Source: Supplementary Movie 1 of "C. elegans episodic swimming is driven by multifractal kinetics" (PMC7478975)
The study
The authors keep single adult C. elegans in a microfluidic device (WormFlo, 108 disc-shaped chambers, one worm per chamber), record them for days at 20 frames/s, and analyse the timing of their movement statistically in wild-type and egl-4 (PKG) mutants.

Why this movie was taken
It shows the raw recording and how activity is measured. Wild-type young adults are in perfused M9 buffer without an energy source. Upper panel: grey bright-field view of the numbered chambers (each 2 mm wide); green marks pixels that changed between successive compressed images, not fluorescence. A red box marks animal 43. Lower panel: that animal's trace, with number of changed pixels (green, "compressed") against time, apparently in seconds; the blue step line is labelled "swim/rest". The vertical dashed line is the current time; the horizontal line is probably the activity threshold (not labelled). The clock runs from day 1, 0 s to 29 s, 50 ms per frame index. No scale bar.

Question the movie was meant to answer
How does an individual worm's movement vary over seconds, and how does the pixel-count trace relate to what the worm is seen doing?

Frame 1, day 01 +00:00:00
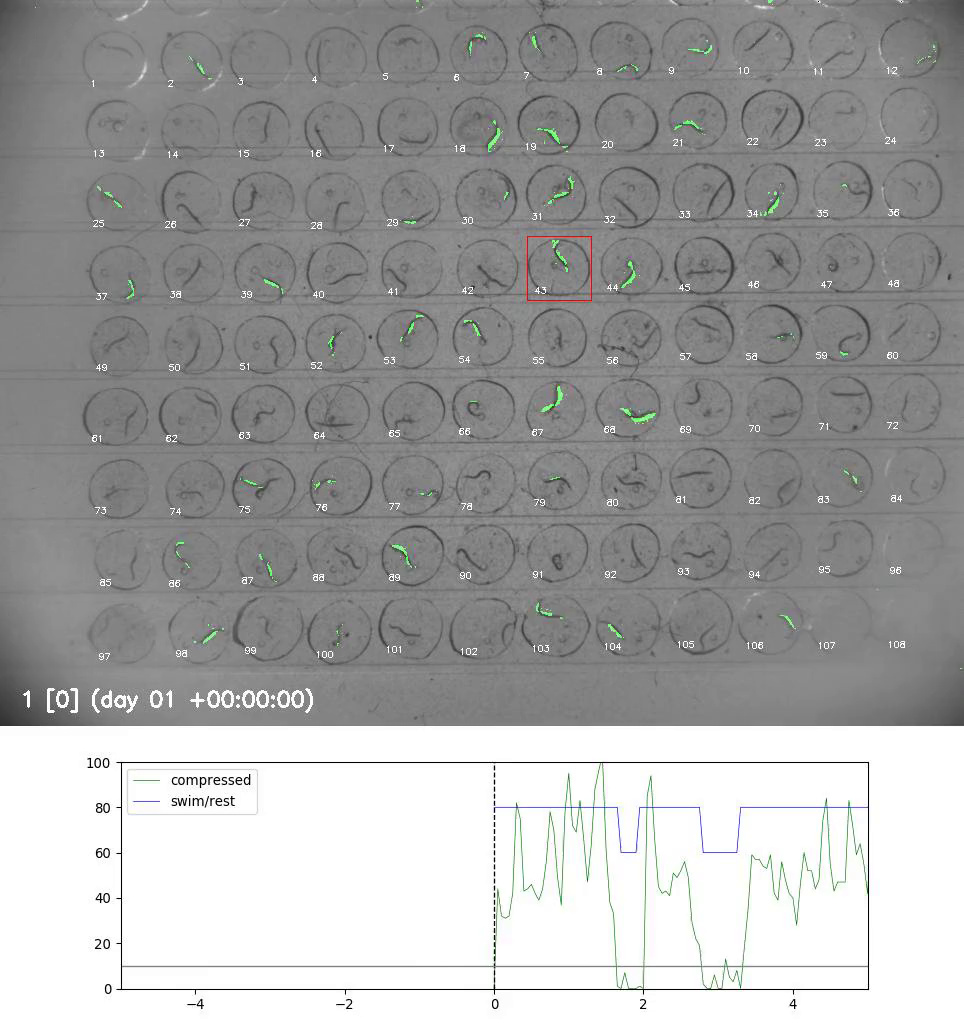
Each chamber isolates one young adult wild-type worm, whose neuromuscular system is driving, or withholding, the swimming stroke. In liquid, C. elegans is known to swim by alternating dorsal and ventral body bends at roughly 1–2 per second: cholinergic motor neurons contract body-wall muscle on one side while GABAergic neurons relax the other. Command interneurons and sleep-promoting neurons can start or stop this rhythm, and feeding state and EGL-4 (PKG) signalling bias such switching in other assays. Perfused M9 supplies no energy source, so movement here must draw on stored reserves. The recording asks how each animal divides its time between swimming and stillness.

At this moment the worms are not acting in unison. Roughly 40 of 108 chambers show changed pixels, while many visible worms, such as 88, 90 and 101, keep curved postures without detectable motion. Some may be between strokes rather than resting; one instant cannot tell. Worm 43 is moving along much of its body, consistent with a swimming bend. Its plotted upcoming trace peaks repeatedly, probably reflecting fast and slow phases of strokes, then falls near zero at about 1.7–2 s and 2.8–3.3 s. Those drops are scored as rest, so brief pauses will interrupt its swimming.

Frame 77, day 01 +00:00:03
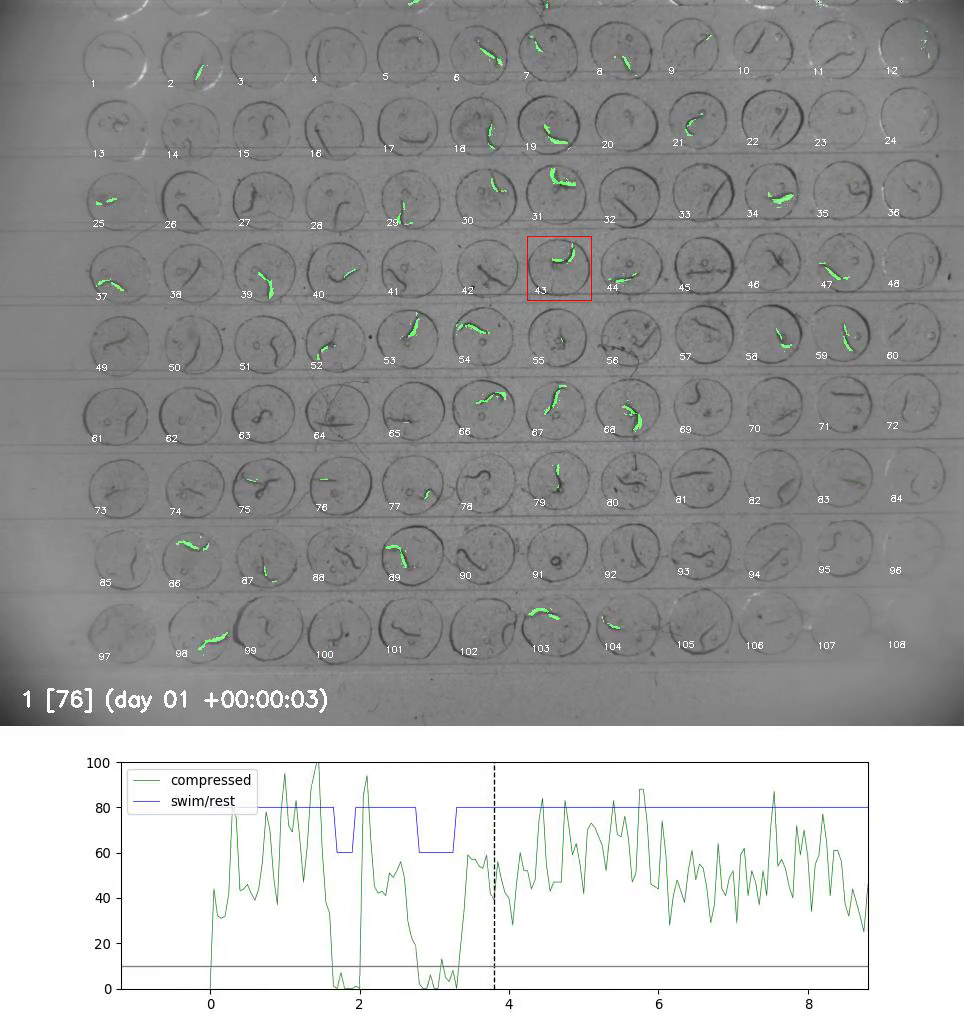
Worm 43 has just stopped and restarted its swimming rhythm twice. Its pixel count fell from a peak to near zero within about 0.2 s, stayed there for roughly 0.3 s, then recovered. After under a second of swimming it faded again, for about 0.5 s, with one small twitch just crossing the threshold line. At 3.8 s it is bending again. Such fast recovery argues against muscle exhaustion or depleted reserves. Circuits upstream of the motor neurons probably withheld the rhythm briefly: in other work, pauses accompany forward–backward command switches or activity of the RIS neuron. These frames cannot distinguish these, and so brief a pause is not evidence of sleep.

Other worms keep their own schedules. Worm 47 began moving, and 100 and 106 went still, while 89 and 103 kept bending. Worms 88, 90 and 101 held essentially the same postures throughout, longer than a normal stroke cycle, so they were resting rather than caught between strokes. Shared flow or vibration is therefore an unlikely driver.

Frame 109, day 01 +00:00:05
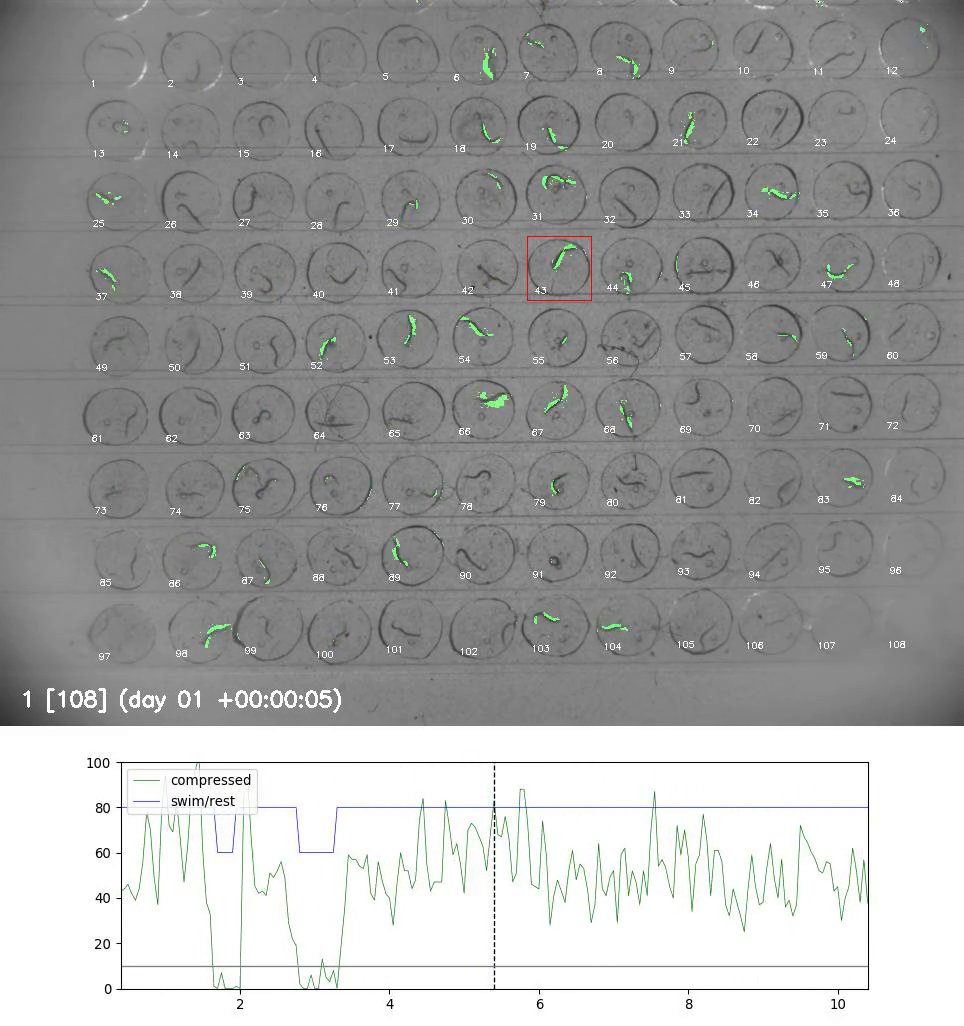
Worm 43 has settled into an unbroken swimming bout, so the circuits that twice withheld its rhythm are now letting it run. Its count stays between about 28 and 84, well above the threshold, and is scored as swimming throughout. Peaks come about every 0.3 s, while its body posture comes round again about every 0.65 s, so each peak probably marks one half-stroke, dorsal or ventral, of a cycle within the known swimming range. Its troughs do not reach zero, probably because the bend travels along the body and different segments reverse at different times. The trace thus reports bending speed and body area moved as well as swim versus rest.

Worm 103 shows why duration matters: it is almost motionless in a tight bend near 5.1 s, but for less than about 0.15 s, which fits a stroke reversal better than a rest. Meanwhile worm 39 slows to slight movement in a curved posture from about 4.6 s, 40 makes only short movements, 83 keeps moving weakly, and 88, 90 and 101 stay at rest, so switching remains individual.

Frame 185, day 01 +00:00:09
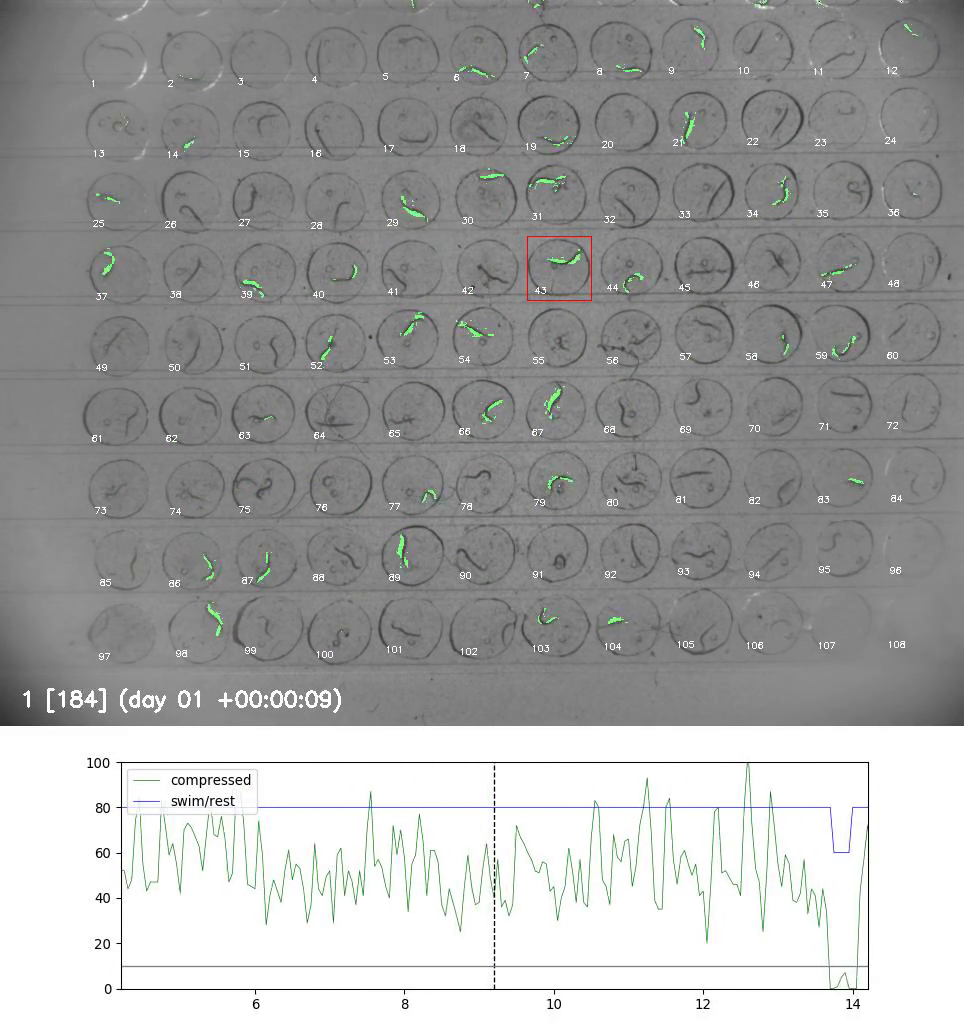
Worm 43 keeps its swimming rhythm running without a break, but moves less of its body per moment. Its count usually falls between 45 and 80 until about 6 s, then mostly between 30 and 60, with a few peaks of 77–87 and a low near 25. Its posture still comes round about every 0.7 s, so the rhythm itself has barely slowed; shallower bends are the likelier cause, though turning in the chamber could also alter the count. Taller peaks ahead, after 10.5 s, argue against progressive fatigue; the next scored rest comes abruptly at about 13.7 s.

Other worms switch into longer rests. Worm 103 stops at about 5.7 s, stirs weakly between 6.3 and 7 s, and bends again from 9.1 s, a rest of about 3.4 s with one stirring inside it. Worm 68 stops bending near 6 s after swimming from the start. Worms 39 and 40 have resumed, and coiled 91 makes a short movement at about 7.3–7.7 s. Between about 6.6 and 8.6 s chamber walls also register brief changes, so the small marks on 100 are doubtful. Worms 88, 90 and 101 remain still, now for about nine seconds.

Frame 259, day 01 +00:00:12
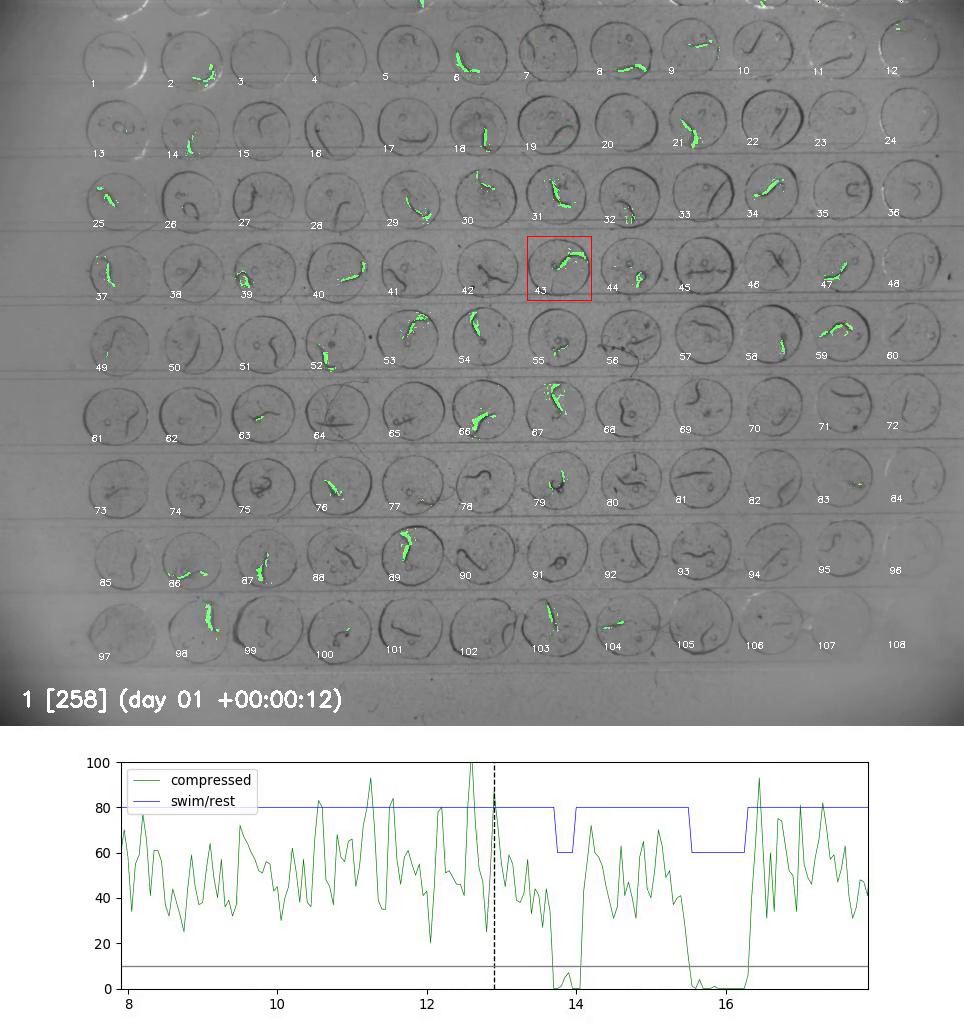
Worm 43 has strengthened its swimming again without pausing, so its earlier quieter stretch was a reversible change, not the start of fatigue. Its count stays mostly between 30 and 72 until about 10.4 s, then repeatedly reaches 80–93 and peaks near 100 at 12.6 s. Lows of about 20–25 between the peaks still clear the threshold, so they are scored as swimming. Its posture continues to come round about every 0.7 s, as in the quieter stretch, so deeper bends from stronger motor drive probably produce the peaks rather than a faster rhythm, although turning could also change how many pixels each bend alters.

Across the device, a little under 40 animals are moving, as at the start, and roughly 30 are the same individuals; random reshuffling would give an overlap of about 13–15. Swimming and resting states therefore tend to persist for seconds, probably maintained by each worm's own circuits. A minority change: worm 40 now swims steadily, 18 has resumed after several seconds with only weak movement, and 76 uncoils and moves, while 75 bends in short bouts and is briefly still in a tight coil. Worms 88, 90 and 101 remain at rest, now for about thirteen seconds.

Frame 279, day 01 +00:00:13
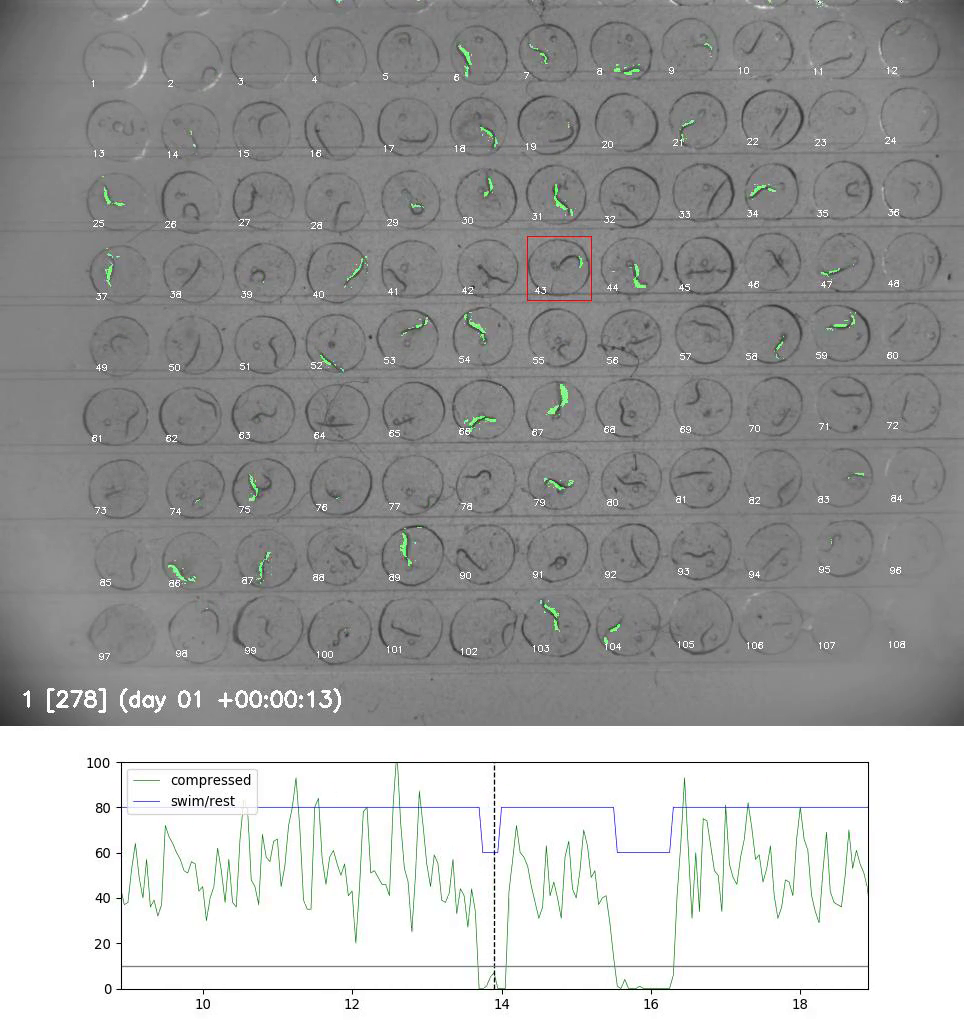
Worm 43 has just ended its roughly ten-second swimming bout, its swimming rhythm withheld along most of the body. After the last tall peak at 12.9 s, its count drifts down to about 28–45, then falls to zero within about 0.1 s near 13.7 s. The drift may mean weakening motor drive, but similar lows occurred mid-bout, so only the abrupt stop clearly marks the transition. At 13.9 s the worm holds a hooked posture while one end moves slightly. This adds about seven changed pixels, below the threshold, so "rest" does not mean complete immobility. Head and neck muscles have partly separate motor control, so this could be a head movement, though the moving end cannot be identified here.

The upcoming trace restarts at about 14 s, again suggesting a brief interruption by upstream circuits, not exhaustion. Elsewhere, worm 2 stops in a curl from about 13.2 s, worm 7 keeps moving, and 89, 103 and 104 bend on; 88, 90 and 101 remain at rest.

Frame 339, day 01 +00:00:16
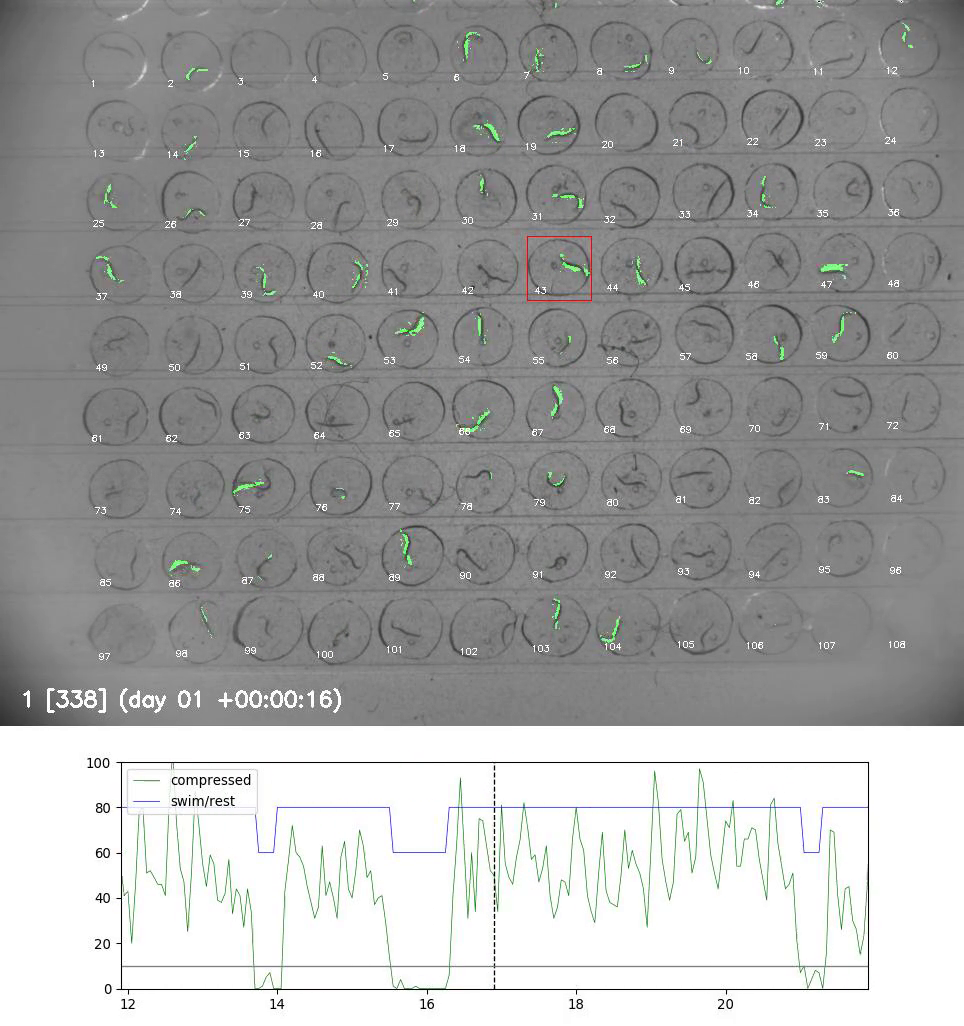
Worm 43 swims for only about 1.5 s before its circuits withhold the rhythm again, this time for about 0.75 s, its longest rest so far. The count slips from about 70 to 40 before falling to zero near 15.5 s, then stays at 0–4, so even the small movement seen in the previous pause is almost absent. At 15.9 s the worm holds a curved posture. Swimming then returns within about 0.2 s, peaking near 93, so the motor neurons and muscle could deliver strong bends at once. That fits release from an upstream brake, or renewed command drive, better than slow recovery of energy. This worm's short pauses have come in two close pairs separated by a long bout, hinting at a pause-prone state, but four pauses are too few to establish clustering.

Worms 89, 103 and 104 keep bending through 43's rest. Worms 2 and 39 are moving again, 21 is now still, 91 and 100 make only brief movements, and 88, 90 and 101 remain at rest after about 17 s.

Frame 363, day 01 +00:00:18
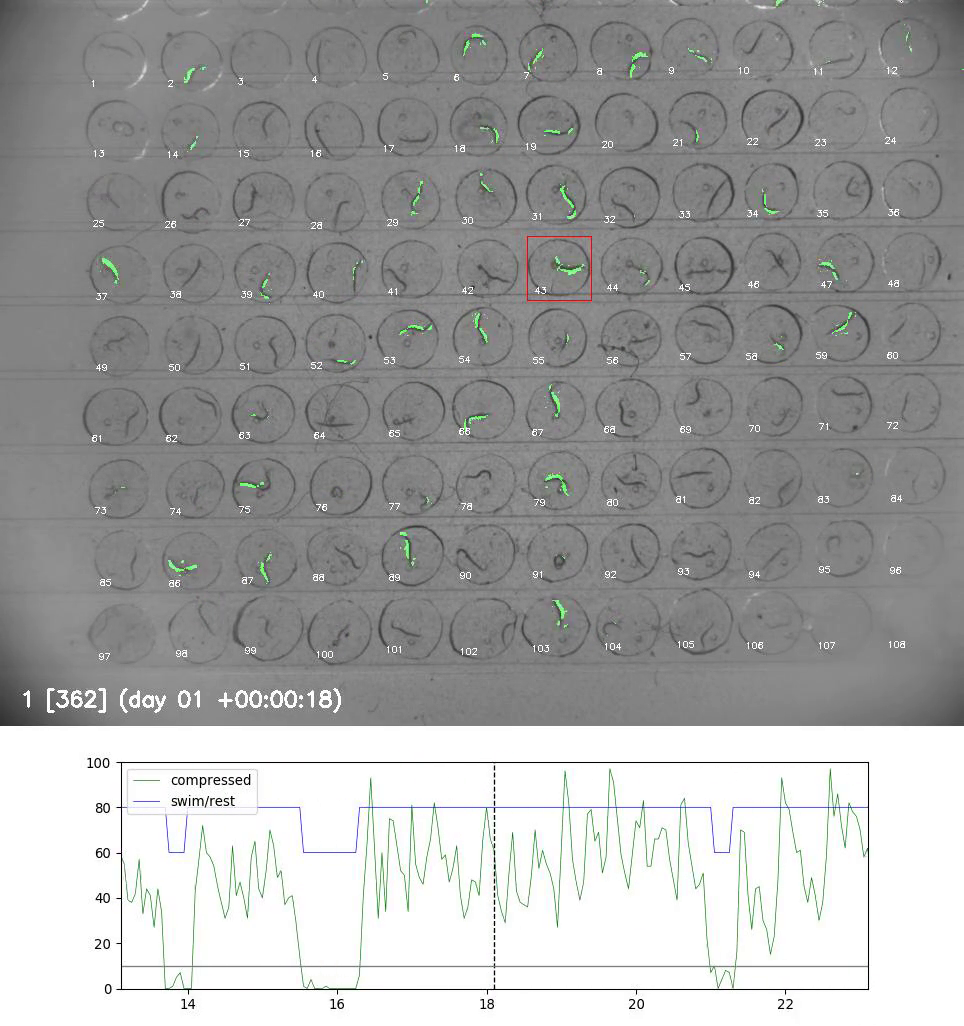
Worm 43's circuits now sustain the rhythm they released at 16.3 s, and it swims without a break through 18.1 s. Its count varies between about 31 and 82, and its troughs clear the threshold, so the 0.75 s rest left no visible deficit. Peaks at about 17.0, 17.3, 17.6 and 18.0 s fit half-strokes of a cycle of roughly 0.6–0.7 s, and the worm's posture supports this by coming round about every 0.6 s. The plotted trace puts its next rest near 21 s, making this bout about 4.7 s. Bouts of roughly 1, 10, 1.5 and 4.7 s suggest widely variable stopping times, but too few to establish a rule.

Worm 86 bows in opposite directions at the start and end of the interval, consistent with alternating dorsal and ventral contraction. Worm 98, after weakening, makes its last body movement at about 16.9 s and then holds its posture, and 104 nearly stops, while 87 progresses from slight movement to whole-body bending. Worms 91 and 100 again move only briefly, perhaps posture adjustments within longer rest. Worms 88, 90 and 101 remain still.

